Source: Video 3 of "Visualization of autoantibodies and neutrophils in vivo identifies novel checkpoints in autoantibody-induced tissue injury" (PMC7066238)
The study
The authors inject fluorescently labelled antibodies against type VII collagen into mice to model the skin-blistering disease epidermolysis bullosa acquisita, and use multiphoton microscopy of the ear to follow antibodies and myeloid cells in living skin.

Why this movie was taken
It is one of a set of recordings (Videos 2-5) of myeloid cells in ear skin of anaesthetised LysM-eGFP mice. The caption does not say which condition this one shows: anti-type VII collagen or control normal rabbit IgG, ear mechanically irritated (scratched with forceps) or not, and the day are all unsure. Green: eGFP in myeloid cells; settings favour bright neutrophils, but monocytes are not excluded. Blue: probably the collagen second harmonic signal (colours are not stated for this file). Single panel, a 3D view of an image stack in a box about 200 µm wide by the scale bar. The printed clock runs from 0 to 14 min over 29 frames, about 30 s apart. Scale bar 40 µm.

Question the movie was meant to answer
How do eGFP-positive cells behave in the ear skin over several minutes; do they move or change shape, and how long do they stay in one place?

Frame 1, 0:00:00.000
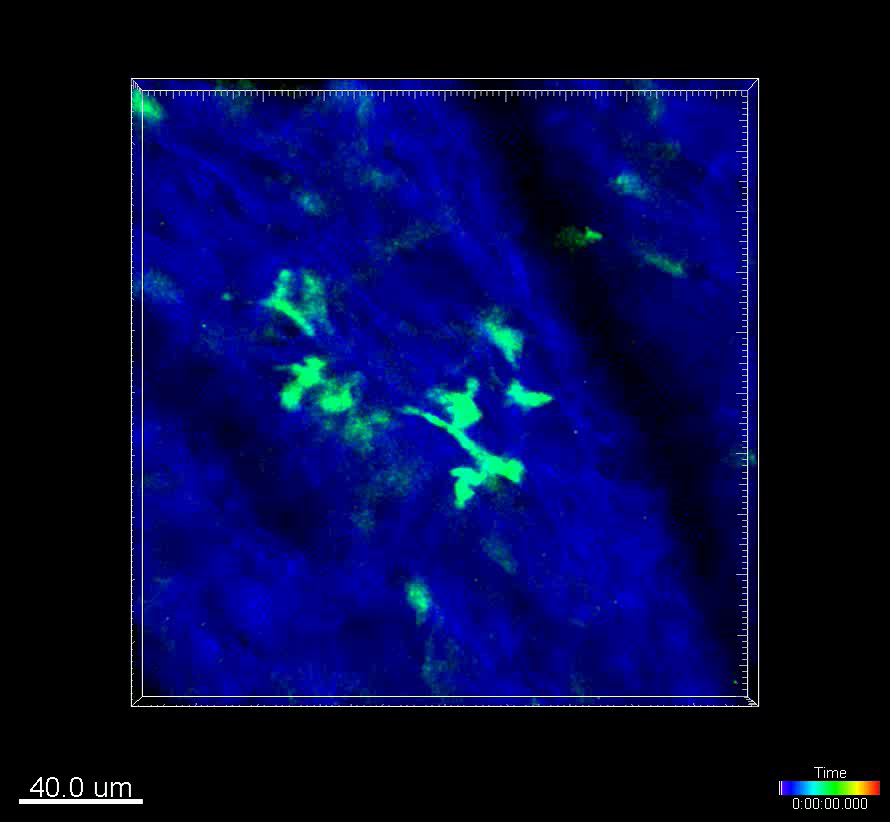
The dermis of the mouse ear is a collagen mesh threaded with vessels, and myeloid cells patrol it or enter it from the blood. In LysM-eGFP mice the lysozyme M promoter drives eGFP, strongly in neutrophils and usually more weakly in monocytes and macrophages. In this disease model, antibodies against type VII collagen bind the anchoring fibrils below the epidermis. Neutrophils that engage these immune complexes through Fc receptors can release oxidants and proteases that split the skin. The recording asks whether the cells crawl, change shape or stay put; which antibody or irritation this ear received is unknown.

At the start, eGFP-positive cells are already in the tissue, with the brightest gathered in two loose groups within the collagen, whose second harmonic is probably the surrounding signal. Several are lobed or drawn out, and one branched profile spans roughly 45 µm, too long for a typical single neutrophil, so it may be touching cells or a resident macrophage-like cell. Such shapes suggest spread or crawling cells, but one frame cannot show movement. Fainter, blurred cells are probably deeper or express less eGFP. The collagen-poor band, about 20 µm wide, could be a vessel, though without a vessel label this is a guess; a small eGFP-positive cell lies over or within it.

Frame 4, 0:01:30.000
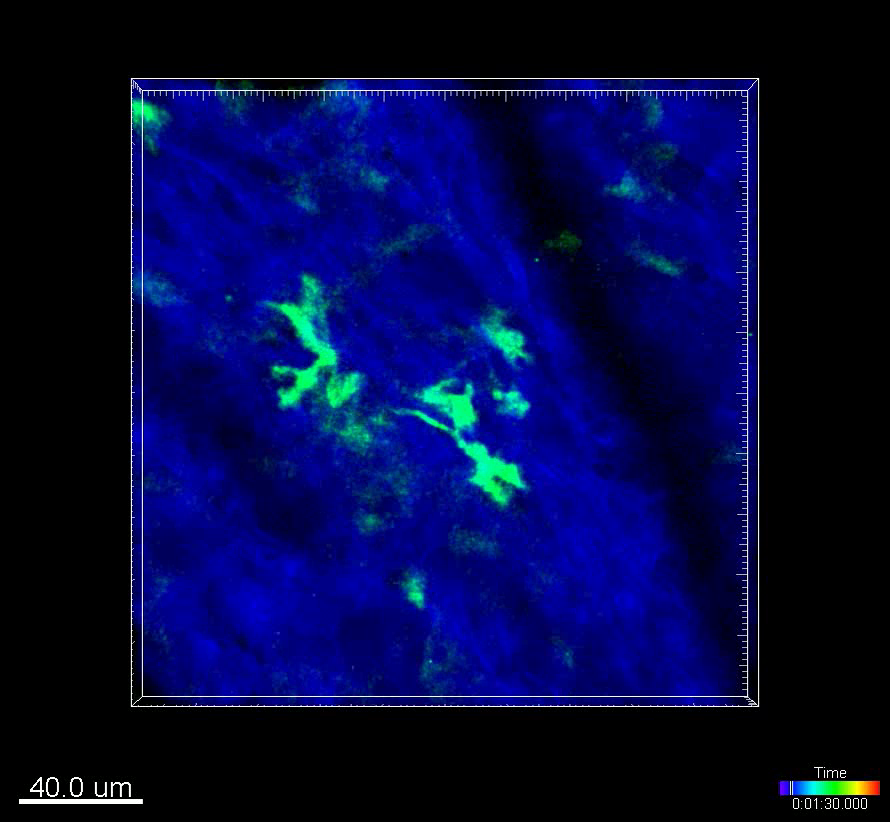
The myeloid cells are remodelling their edges, and one starts to shift toward its neighbour. In the looser pair away from the dark band, the forked cell pushes its front about 8 µm toward the other and withdraws an arm at its rear, so its mass follows by about 4 µm in the first minute. The neighbour also reaches out, and by 1:30 the two profiles meet; contact or mere overlap in depth cannot be told apart. Elsewhere cell bodies hold position, which is more like probing than directed migration. The cell nearest the band extends a knobbed tip by 0:30, then withdraws it. At the base of the long process, a side lobe folds back into its cell body, while the thin strand stays anchored.

Extension and retraction within a minute or so fit actin-driven protrusion and myosin contraction, probably as cells test matrix or neighbours. Such lability makes the long branched profile less like a fixed resident cell, though it does not identify neutrophils. The cell in the band loses its bright tip by 0:30, but its dim body stays, so it is not being carried freely in blood.

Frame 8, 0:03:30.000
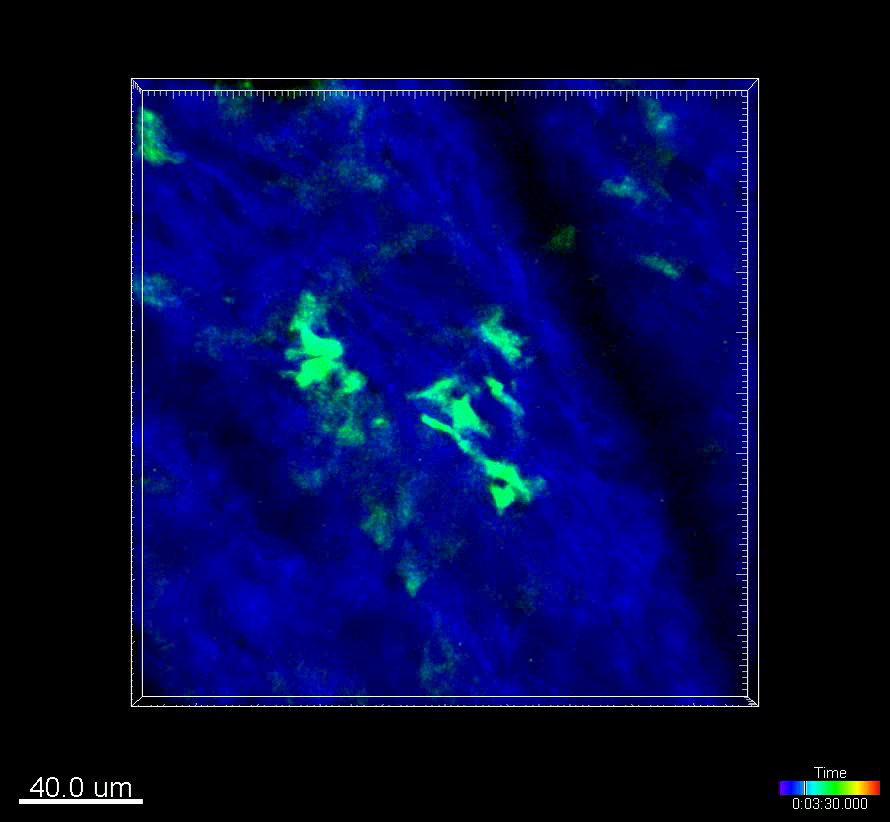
The two myeloid cells that met away from the dark band now draw together, hauling in their rears rather than just probing. Their joined profile compacts from about 34 to 25 µm, and the centres of its two halves close from roughly 19 to 11 µm apart. The forked cell retracts its rear first, between 1:30 and 2:30, as its mass moves toward the contact; the other cell's prongs then draw in. By 3:30 two thick lobes face each other across a cleft, which lies where the two profiles first met and so is probably the boundary between the cells.

The long strand that had seemed anchored loses about 10 µm from its far tip and thickens, while its cell body shifts a few micrometres the opposite way and opens a notch, then a gap. This fits a trailing tail being released and hauled in by actomyosin, with the front perhaps splitting around collagen, though tilting in depth could also shorten it. The small cell nearest the band stretches into a thin rod.

A cell entering at the border of the imaged volume advances about 8 µm while the collagen stays put, so whole-tissue drift cannot explain this. The dim cell in the dark band remains.

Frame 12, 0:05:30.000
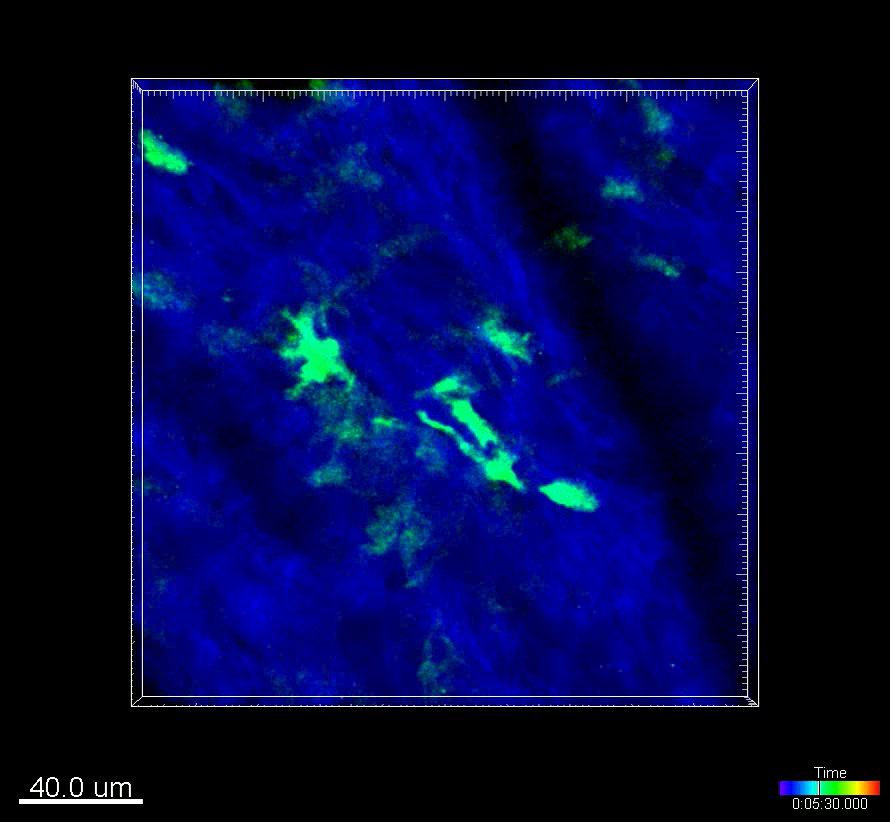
One myeloid cell breaks away from its cluster and crawls, the fastest directed movement so far. From the body at the base of the long strand, a lobe pushes toward the dark band by 4:00, fills and stays joined only by a neck at 4:30, then separates by 5:00. At 5:30 it is a smooth spindle about 19 µm long, its leading tip some 17 µm further on. That speed, roughly 9 µm/min, fits amoeboid neutrophil crawling, with actin pushing the front and myosin squeezing up the rear; LysM-eGFP neutrophils in infected footpad skin had a median of about 8 µm/min (PMC2645696).

The earlier gap at the strand's base was therefore more likely a boundary between two cells than one front splitting around collagen. The strand's owner stays behind, its far tip still anchored, and the neighbouring cell elongates until their profiles meet.

The two drawn-together cells lose their visible cleft by 5:00, then sprout short spikes in place, resuming probing. The rod-like cell near the band fades, probably by leaving the imaged depth. Crawling and holding cells thus coexist within tens of micrometres, suggesting local cues or cell state rather than a uniform signal.

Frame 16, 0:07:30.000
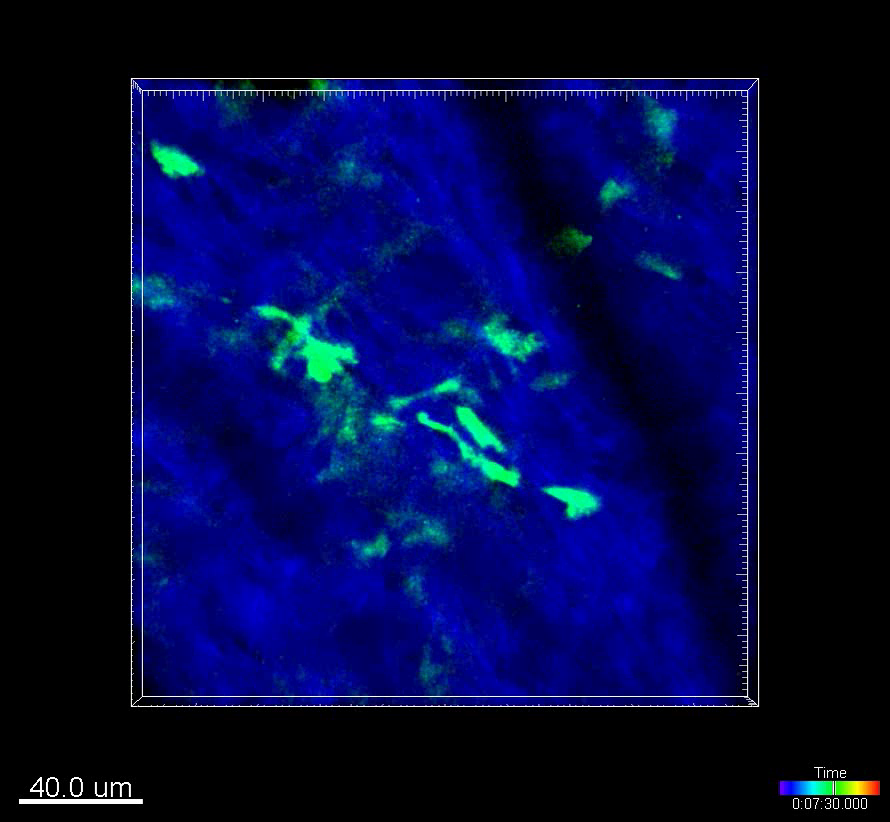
The breakaway cell stalls after its burst of crawling: its leading tip advances only about 1 µm in two minutes, although the cell reshapes from a spindle into a broad-fronted wedge with a thin tail. It therefore remains polarised while hardly advancing. Stop-and-go movement like this is common in neutrophils crawling through tissue; the pause could reflect weak traction, dense collagen or a local signal, which the movie cannot separate.

The joined pair redistributes its protrusions, drawing in its lower prongs while an arm at the opposite end lengthens steadily by about 9 µm, and a dimmer side arm emerges beside the main body. The body barely moves, so this is still probing. Near the long strand, another cell sends a thin process about 11 µm toward a small neighbour, without clear contact. The strand's tip stays put and becomes knobbed, probably at an adhesion, while its owner and the adjacent rod-shaped cell show a clean gap, supporting two separate cells.

The cell in the dark band regains a bright tip by 6:00, so it is still active. The cell that entered at the volume's border keeps creeping at about 2 µm/min.

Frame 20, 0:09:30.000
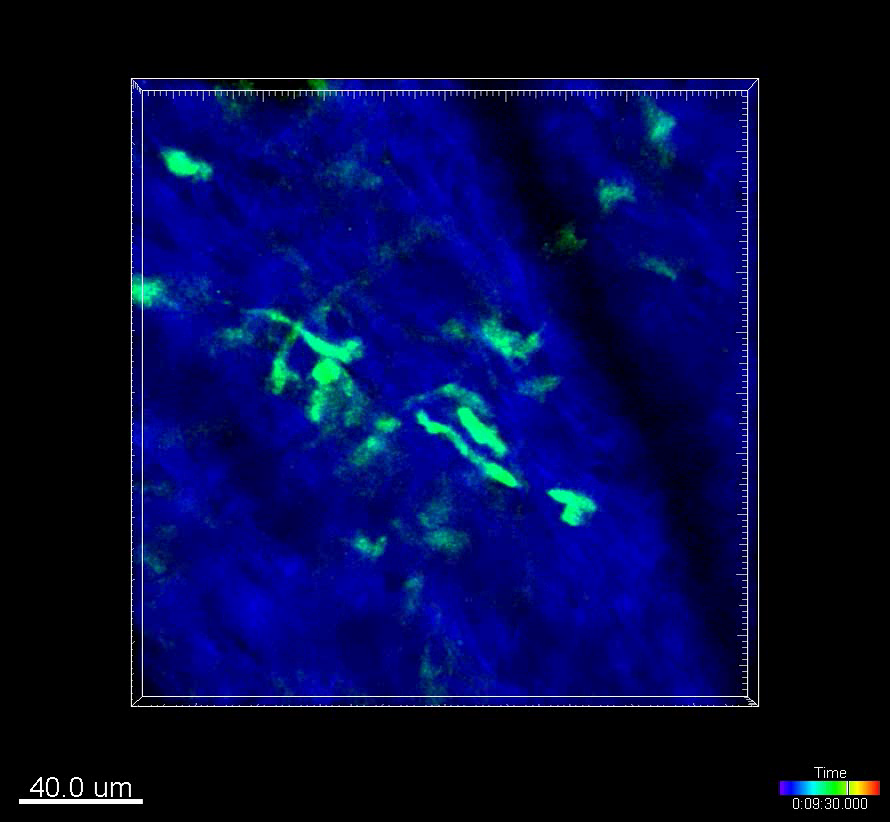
The joined myeloid profile comes apart, as expected of two closely apposed cells. A cleft opens by 8:30, and by 9:00 it divides a bar with a forked end from a rounder body below. It runs where the earlier cleft had closed by 5:00, so it is probably the same cell boundary, although a thin bridge cannot be excluded. The dimmer side arm lengthens by about 6 µm and ends in a knob, while the round body gains a downward lobe by 9:30, unless a deeper cell overlaps it. Protrusion without net travel still fits probing.

A bright cell appears at the border of the imaged volume nearest this pair, first as a sliver at 9:00 and then as a patch of about 35 µm² by 9:30. Either it crawls in from the side or it rises from another depth.

The breakaway cell remains stalled but changes polarity: it becomes blunt by 8:30, then pushes a lobe sideways by 9:30, perhaps searching for a new path. Near the long strand, the neighbouring cell withdraws its process from the small cell and curves beside the rod-shaped one. The strand's tip stays anchored, and the cell that entered earlier keeps creeping at about 2 µm/min.

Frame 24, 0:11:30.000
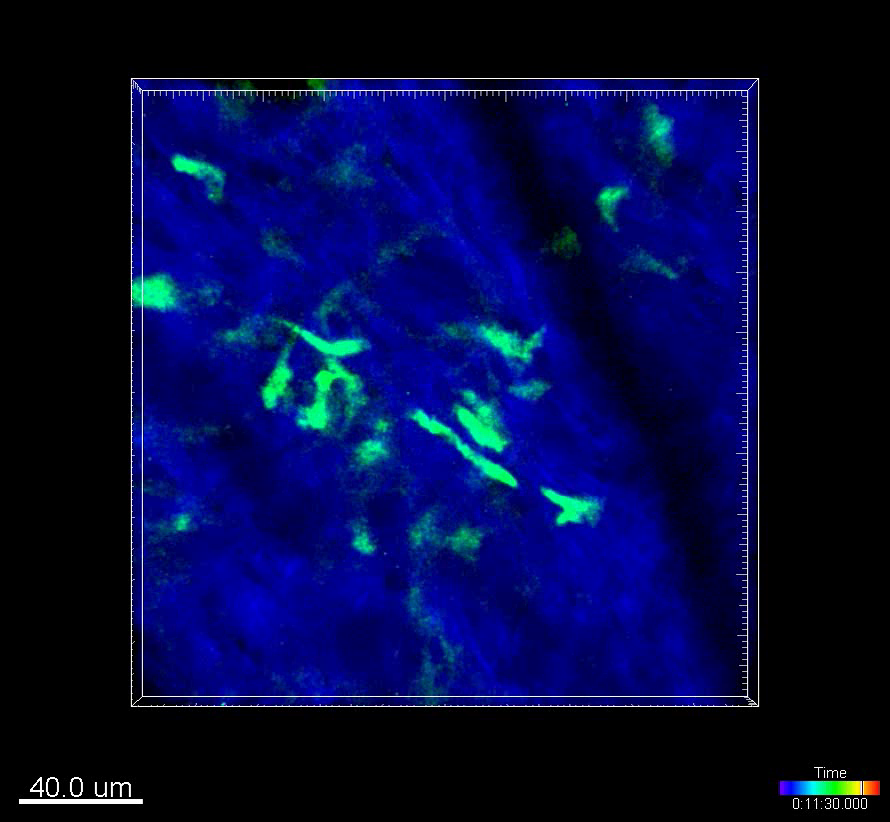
The clustered myeloid cells shift their contents into some extensions and withdraw others, reshaping without leaving, while new cells arrive around them. Below the bar-shaped cell, the round body shrinks as its downward lobe fills into a thick foot by 10:30. This supports a true protrusion over an overlapping deeper cell. The bar closes its fork and draws its opposite tail in by about 10 µm, while the side arm lengthens by roughly 5 µm and its stalk thins.

The bright cell arriving at the volume's border fills out to about 90 µm² by 11:30, its front advancing only about 5 µm, and another cell brightens some distance below it. Recruitment or movement up from depth could explain both.

Near the long strand, the curved neighbour pulls in its process by about 15 µm and ends compact against the rod-shaped cell. The strand straightens while its far tip holds, as would be expected if tension rose between anchored ends. The breakaway cell largely abandons its sideways lobe and re-forms a thin tail along its original axis, gaining only 2 µm.

The creeping cell that had entered at the border, now isolated, sends out a curved process of about 7 µm while still moving at 2 µm/min.

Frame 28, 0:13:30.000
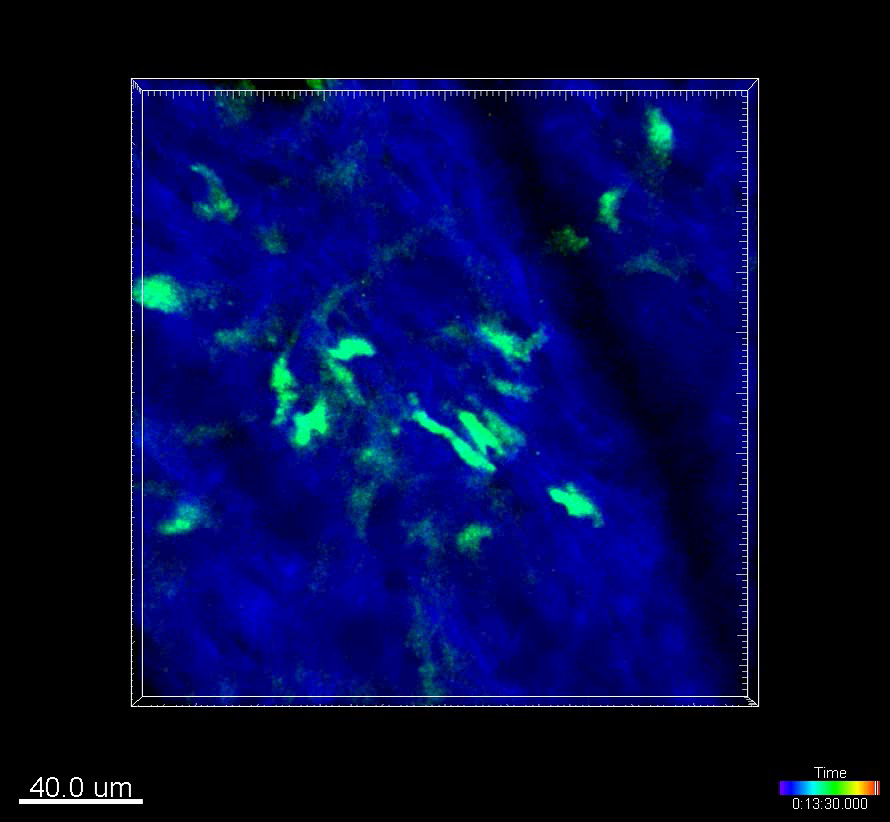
The myeloid cells now haul in their tails, and at least two shift their whole bodies rather than just probing. The creeping cell that entered at the border empties its bulk into its curved process. By 13:30 the process is the new body and the old body has thinned to a tail, moving the cell's mass about 10 µm in two minutes, more than twice its earlier pace. In the cluster, the cell with the thick foot pulls its upper lobe down into it and becomes compact, also shifting about 10 µm. In both, cytoplasm follows the protrusion and the rear contracts, as in amoeboid crawling.

The bar-shaped cell loses its thin tail, about 13 µm, and separates from the side arm, which was therefore probably a neighbouring cell, not a branch. The compact cell beside the rod-shaped one slides several micrometres along it.

The long strand's base retracts about 8 µm while its far tip holds, suggesting stronger adhesion there. The breakaway cell rounds up by 12:30, then tapers at its opposite end, perhaps repolarising, with little net travel. The bright cell that arrived at the border stays put, as does the dim cell in the dark band.

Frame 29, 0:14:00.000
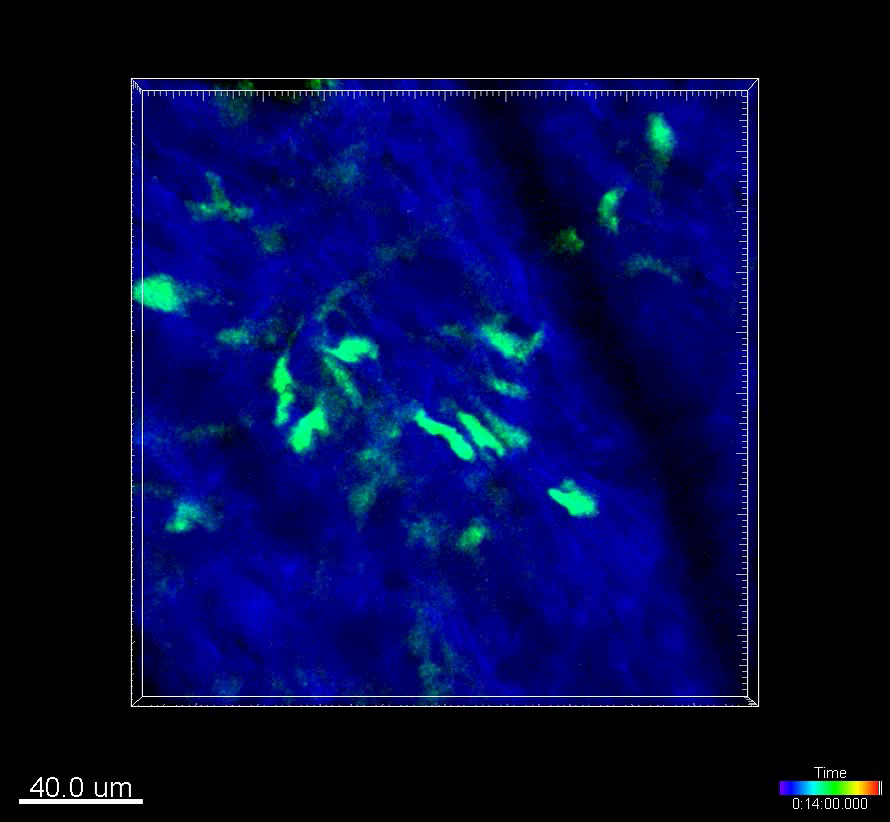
The myeloid cells end the recording still contracting their rears, faster than before in places. The long-strand cell hauls its thick base about 8 µm toward its fixed far tip in 30 s, as much as in the previous two minutes, and thickens as it shortens. A sudden release of adhesion at the base, followed by myosin contraction, would explain this, though tilt in depth could contribute. The strand, first read as a trailing tail, now behaves more like a forward anchor.

The creeping cell that entered at the border draws its thinning old tail in by about 4 µm and spreads two short arms at its new end, widening to about 20 µm, perhaps choosing between directions. The breakaway cell loses its taper and regains a blunt end facing away from the cluster, so its suspected repolarisation did not persist.

The dim cell still occupies the dark band. Across 14 min, most trackable cells reshape but remain local; a few migrate, one in a burst and one by steady creeping, ending about 39 µm from where it entered. With treatment unknown, this cannot be attributed to autoantibody.

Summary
EGFP-positive myeloid cells sit in the dermal collagen and repeatedly extend, fill and retract processes, as expected of actin-driven protrusion and actomyosin contraction, though neither was imaged. From 0:00 to 3:30 two cells of the looser group reach toward each other, meet at 1:30 and draw together into a compact profile, while most others probe in place. Between 4:00 and 5:30 a cell breaks from the other group and crawls at about 9 µm/min, then stalls but keeps reshaping to 14:00. The compact pair separates from 8:30, along the same boundary, and its "branches" are resolved into several profiles by 14:00. A bright cell arrives at the border of the imaged volume from 9:00 and stops there. The long-strand cell keeps its far tip fixed and hauls in its base, most sharply after 13:30.

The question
The movie answers this partly. The cells clearly change shape (0:00, 3:30, 7:30, 11:30), and several travel: the breakaway cell (4:00-5:30), the cell that creeps in from the border (about 39 µm net in 14 min, slowest at first and fastest after 11:30), and the cell that fills its foot and follows it (about 19 µm, 9:00-14:00). A dim spindle near the band also moves toward the cluster, about 17 µm from 5:30 on. Others stay local: the rod-shaped cell and the dim cell in the collagen-poor band move less than 10 µm. The breakaway cell stays near its new site for at least 8 min and the band cell for all 14; these dwell times are minimums, because the recording ends first. Overlap and movement in depth blur identities. The movie cannot establish cell type or any effect of antibody or irritation.

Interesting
1. The long-strand cell, its rod-shaped neighbour and the breakaway cell lie at similar angles to one another for much of 7:30-14:00, but some 20-50° off the collagen-poor band, so the band does not seem to set their axis. Shared local collagen fibres or a common cue might; the local fibre direction is too mixed here to say. Test: compare cell axes and tracks with second-harmonic fibre orientation across many fields.

2. The dim cell in the band stays within about 7 µm for 14 min, yet its bright tip goes by 0:30 and returns by 6:00. It is probably a live cell probing in place or shifting in depth. It could be adherent inside a vessel, perivascular, or at another depth. Its persistence is well supported; its location is not. Test: inject fluorescent dextran or anti-CD31, add Ly6G labelling, and block β2 integrins.

3. Two cells converge by 3:30, stay together for about 5 min and then separate. This could be brief mutual attraction, a shared local cue, or chance overlap in depth; neighbours do not stream in to join them, so I would not call it swarming. My confidence is low. Test: label cells sparsely, track them in 3D with finer depth steps, and block LTB4 signalling.

